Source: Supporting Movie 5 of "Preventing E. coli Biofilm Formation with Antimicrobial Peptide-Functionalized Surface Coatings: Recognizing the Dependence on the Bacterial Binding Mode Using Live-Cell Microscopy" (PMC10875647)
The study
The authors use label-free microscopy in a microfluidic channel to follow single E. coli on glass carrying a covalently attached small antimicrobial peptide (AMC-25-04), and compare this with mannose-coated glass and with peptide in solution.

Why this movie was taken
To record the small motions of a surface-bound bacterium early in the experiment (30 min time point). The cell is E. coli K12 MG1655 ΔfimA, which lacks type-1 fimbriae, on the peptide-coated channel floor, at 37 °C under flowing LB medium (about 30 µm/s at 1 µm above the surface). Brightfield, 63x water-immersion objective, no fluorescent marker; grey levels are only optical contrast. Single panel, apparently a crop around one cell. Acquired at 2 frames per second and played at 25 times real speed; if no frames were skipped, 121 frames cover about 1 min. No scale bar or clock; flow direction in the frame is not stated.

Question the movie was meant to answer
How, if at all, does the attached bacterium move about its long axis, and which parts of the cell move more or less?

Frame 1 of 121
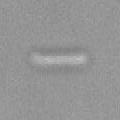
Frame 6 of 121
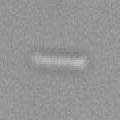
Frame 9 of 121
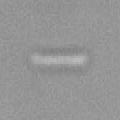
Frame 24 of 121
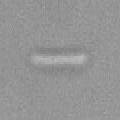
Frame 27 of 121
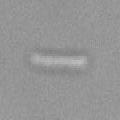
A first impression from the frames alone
The cell is hinged near one pole and the rest of its body is free, and this lasts all minute. Frames: the brighter pole makes every large swing, the midcell goes the same way by about half as much, and the fainter end barely moves or counter-shifts slightly. Compare 6-7 with 120-121. Established: a rod lying on a uniform sticky surface could bond along its whole length, and this strain lacks type-1 fimbriae that could act as long tethers. Inference: load-bearing peptide-envelope contacts occupy a small patch near one end, so most of the surface-facing envelope may not be bonded 30 min into the experiment. Whether the patch reflects polar envelope chemistry, the first point of landing, patchy coating or flow alignment is unknown.

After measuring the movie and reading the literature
Bacterium on peptide glass pivots near one end
One E. coli on antimicrobial-peptide-coated glass swings like a stiff rod pinned near one end for the whole movie, but the source paper already reports and plots this motion, and the example cells in four of its other movies, including one on peptide-free glass, also pivot off-centre.

The claim that survives concerns one cell. In this movie the rod rotates stiffly about a point near its left, fainter end, 0.116 along the tracked span (0.10-0.15 by block bootstrap). A second tracker gives 0.108, and removing slow drift gives 0.127. Midcell moves 0.47 as far as the free end, and departure from a straight line is 0.11 px. The pivot is stable in six of six blocks, and a motionless synthetic rod gives only 0.08-0.12 px of scatter. The hinge is not perfect: it drifts by 0.23 px, visibly in the last two frames.

What is not tested comes next. No contact was imaged, so a hinge made of peptide and envelope is inference, and weak or sparse bonds downstream remain possible. The available control went against peptide specificity. All four other cells tracked are also quieter at the left end, and the one on peptide-free mannose glass has the most polar pivot, 0.03, with smaller swings. Movie 3, the paper's own example of patch binding, has a loose pivot that wanders 0.70 px. The quiet end is not always the fainter one: Movie 4 is the exception.

Flow explains the side. Cells drifting past move left to right in Movies 3 and 6, as in Fig 2f, so the quiet end is upstream there. The main movie has no usable passing object, and its direction is inferred. A cell pinned off-centre would be turned until its longer part trails downstream.

The source paper has all of this. It describes twisting about a point upstream of the centre, assigns it to one small patch, and cites this movie for the fimA mutant's asymmetric twisting. Fig 4h plots least motion left of centre, and the graphical abstract draws a grafted-peptide cell with one end lifted. This cell is more polar than the population minimum, which ordinary variation can explain. The nearest other paper opened, PMC11263347, finds that the old pole of dividing E. coli in flow moves about half as much as the new one, so unequal poles do not require peptide.

What remains is a caveat: the single cells in Movies 1 and 4, described as symmetric, pivot off-centre in the deposited files. One cell per condition cannot overturn the paper's population profiles. Observation confirmed; mechanism partly supported; nothing new.

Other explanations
1. Pole-biased attachment not caused by the peptide (old pole, polar appendages). For: PMC11263347 reports that the old pole of dividing E. coli moves about half as much as the new one; the mannose example is the most polar. Against: no type-1 fimbriae in this strain; pole age unknown. Untested. About 0.35 as a contributor; compatible with the patch.
2. Flow selection: a cell pinned off-centre turns until its longer free part trails downstream. For: quiet end on the left in 5 of 5 tracked cells, flow left to right in the 2 of 2 movies where it could be read, alignment in Fig 4g. About 0.75 as the reason for the side; it still needs an off-centre attachment.
3. Bonds along the whole body. Evenly spread bonds should give central rocking (inference); not seen in this cell. Uneven bonds, dense upstream and sparse downstream, would look much like a patch and are not excluded. Even 0.05, uneven 0.15.
4. Tracking, drift or compression artefact. Against: synthetic controls, second tracker, high-pass and frame-difference pivots. Below 0.02.
5. Tilt of the free pole changing its image. For: the right end is brighter in 4 of 5 tracked movies; the graphical abstract draws one end of a grafted-peptide cell lifted. Against: straight-line profile, residual 0.11 px. About 0.05 as the whole cause; some tilt likely.

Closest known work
PMC10875647 (source, opened): same strain, surface, movie and inference; differs only in a population pivot closer to centre than this cell's. Nothing is left as new in the finding itself.
PMC11263347 (opened, searched passages read): E. coli under flow, old pole of dividing cells moves about half as much as the new; same asymmetry, but no peptide, no fimA deletion and no pivot map in the passages read.
PMC6274349 (opened, word search only): filamentous E. coli under flow; nothing relevant returned.
PMC4256016, PMC3683016 (not opened): fimbrial tethers and pili under flow.
The paper's reference 74 for the single-patch claim could not be read; that it is the 'living patchy colloids' work is recollection, and checks did not find that paper.

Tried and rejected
Tracking artefact: rejected (synthetic rods). Slow drift as the source of the pivot: rejected (high-pass 0.127, frame-difference 0.130 against raw 0.116). Bending: rejected, residual 0.11 px. Moving pivot in the main movie: rejected, 0.10-0.15 in six blocks. 'Fainter pole is always pinned': fails in 1 of 5 (Movie 4). 'Fixed point' in every peptide movie: fails in Movie 3 (SD 0.70 px) and is loose in Movie 6 (frame-difference pivot 0.44 against raw 0.35). Reading flow in the main movie from passing objects: none above noise. Edge-based length in x gave an unusable left edge (SD 10 px). The first centroid profile was noisy at the tips and was replaced.

